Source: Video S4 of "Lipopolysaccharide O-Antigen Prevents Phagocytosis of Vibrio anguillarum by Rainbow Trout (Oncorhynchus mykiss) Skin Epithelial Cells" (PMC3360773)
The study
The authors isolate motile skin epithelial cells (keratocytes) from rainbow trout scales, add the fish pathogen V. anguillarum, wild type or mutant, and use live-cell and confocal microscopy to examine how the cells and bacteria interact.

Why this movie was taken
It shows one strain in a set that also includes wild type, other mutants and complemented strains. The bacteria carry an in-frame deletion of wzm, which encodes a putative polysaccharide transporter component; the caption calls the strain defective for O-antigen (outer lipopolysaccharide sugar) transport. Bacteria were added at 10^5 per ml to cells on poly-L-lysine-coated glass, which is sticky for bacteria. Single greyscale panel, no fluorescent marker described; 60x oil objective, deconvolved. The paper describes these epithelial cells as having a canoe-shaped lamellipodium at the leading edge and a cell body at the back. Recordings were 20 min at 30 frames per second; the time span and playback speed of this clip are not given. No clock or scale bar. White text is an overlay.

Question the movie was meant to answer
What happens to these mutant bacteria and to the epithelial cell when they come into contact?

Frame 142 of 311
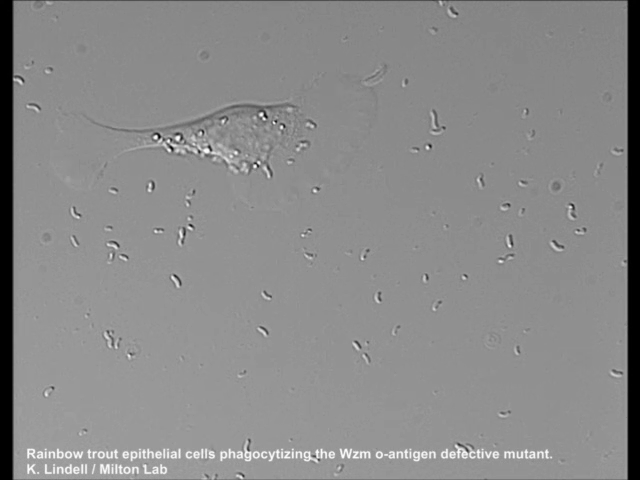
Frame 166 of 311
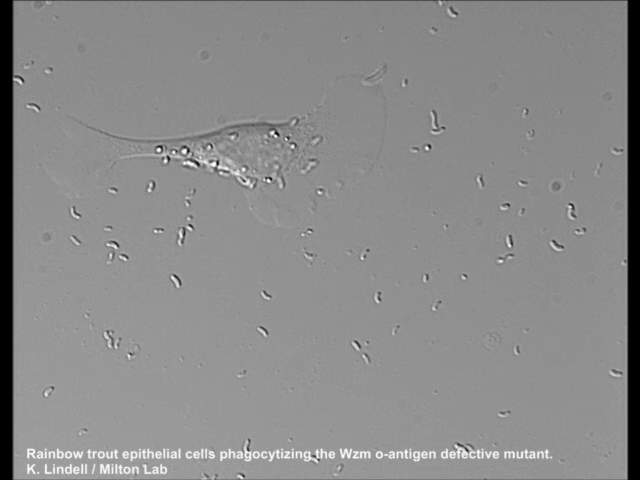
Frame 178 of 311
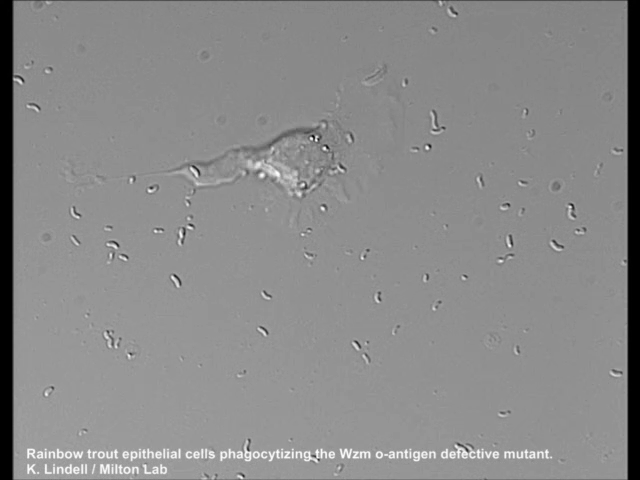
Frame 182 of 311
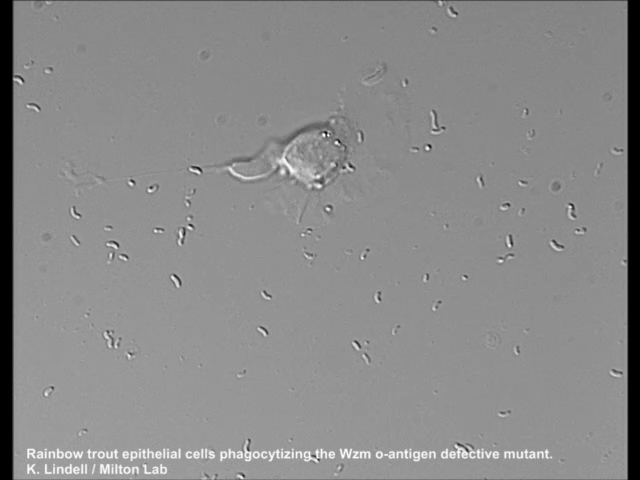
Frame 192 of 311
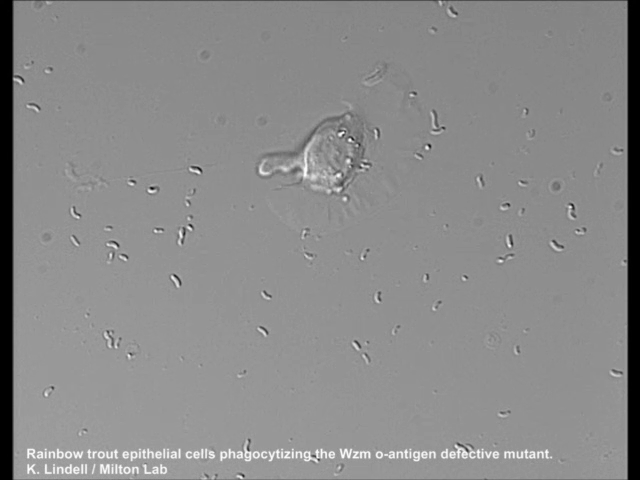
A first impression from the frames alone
Individual bacteria are carried inward across the lamella against the direction of spreading. Seen: the long rod at the lower margin of the broad lobe pivots, then crosses about its own length of glass and ends tip-on against the body by 142, while the sheet spreads the other way. Rods in other places do the same at 187-192, 219-235, 250-266 and 290-311. Body advance closes part of each gap but does not account for the movement relative to the glass. Established: particles bound to lamellipodial membrane can be carried rearward with actin, although actin in firmly adherent keratocytes can be nearly stationary relative to the glass. Inference: the surface of this mutant couples well enough to the moving cortex to be delivered to the body, or retracting folds drag it.

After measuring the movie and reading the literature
Trout skin cells carry captured bacteria inward
In one movie, four tracked mutant bacteria lacking their outer sugar coat were carried back towards the body of a trout skin cell while its thin edge kept spreading forward; the source paper already describes this in words, and what drives it was not tested.

A trout skin cell crawls across glass dotted with Vibrio anguillarum that cannot export O-antigen. The first reader saw bacteria carried inward across the thin lamella while it spread outward. What drives this could not be tested: actin, membrane and surface side are not labelled, and there are no beads, scale or clock.

The movement itself is real in 3 of the 5 windows named, in four bacteria of one cell. The field does not drift. At frames 121-134 a long rod, first pushed outward by the margin, swivels and moves 19.7 px towards the body; a bacterium off the cell stays within 0.3 px. The lobe margin moves outward and the body comes forward only about 8 px (by eye). A smaller bacterium on the same lobe moves inward over the same frames by nearly the same amount (14.7 against 15.7 px). Events at 259-264 and 294-309 repeat it. The event at 219-235 is mostly body advance; that at 187-191 has a fold attached during recoil.

Several measurements go against a simple conveyor. The rod that reached the body by 266-268 came off, moved outward at 270-280 and touched again. An unsupervised screen found only 5 of 22 moving tracks net inward and 15 net outward, although it mixes in bacteria pushed by the body and mistaken identities.

In the wbhA movie 1 of 3 followed bacteria went inward by about 15 px; another was lost at the margin and a third stayed on the glass. In the wzt movie one rod moved about 9 px rearward. In wild-type, complemented and mannose-treated movies, 0 of 10 contacted bacteria I followed were carried. These are one cell per condition, sampled at intervals, not rates, and the authors themselves report that a few percent of wild type are carried.

The best reading is that the bacterium binds the lamella, is freed from the glass and rides rearward-moving cortex or membrane; folds help in some events but none crosses the lobe at 121-134. That step is inference. Beads on fibroblast lamellipodia move rearward by actin polymerisation.

The source paper already says that these mutants attach and migrate along the lamellipodium to the cell body; its Figures 1, 4 and 5 give circled bacteria, fixed cells and uptake counts. What is left as new is measurement only: glass-frame displacement, one pair moving together and one reversal. I score it low.

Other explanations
(1) Folds or retracting ruffles drag the bacteria (about 20% as the main cause; likely a helper in some events): folds touch bacteria at 184-191 and 253-258 in this movie and in the wbhA movie; against it, the lobe is smooth at 121-134 and no crossing fold is seen at 294-309. (2) Swimming, Brownian motion or fluid flow (about 10%): this species swims, and the outward excursion at 270-280 could be partly this; against it, the direction is inward in all 4 tracked cases, two bacteria move together, and neighbours on the glass are still. No test separates this fully. (3) Body advance alone (under 5% for the three clean windows, excluded by glass-frame tracks; largely true for 219-235). (4) Stage drift, splice or encoding artefact (under 1%): drift at most 0.15 px; duplicates distort timing only.

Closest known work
Nearest: PMC3360773 (source, opened): the same phenomenon in the same strain, in words; left over here are only glass-frame displacements, one co-moving pair and one reversal. PMC5299216 (opened, passages): poly-d-lysine beads on the lamellipodial edge of 3T3 fibroblasts move rearward, driven mainly by actin polymerisation; cites earlier work that surface objects move at actin speed and that slow keratocytes slip and show retrograde actin flow; differs in cell and particle, and tests the mechanism with drugs. PMC12462119 (opened, passages): salmon keratocytes take up bacteria within 3-6 h; no inward tracking in the passages. PMC12748573 (opened, passages): salmon skin cells, peripheral engagement then internalisation over hours; population counts. Abstract only: PMC3791455, macrophages lift surface-bound E. coli with filopodium and lamellipodium; PMC2518865, papillomavirus carried inward along actin-rich protrusions.

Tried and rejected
Automatic tracking of all bacteria in six movies: not used for rates, because in other movies the body mask caught the caption text and vesicles were counted as bacteria; its main-movie result (5 of 22 net inward, 15 of 22 net outward) is reported as adverse. Tracker on the wbhA rod jumped to the neighbour, so that event is by eye. The wzt track is trusted only to about frame 202; later positions merge with the body. Absolute speed: not possible. Drift and body advance as sole causes: rejected for the clean windows.

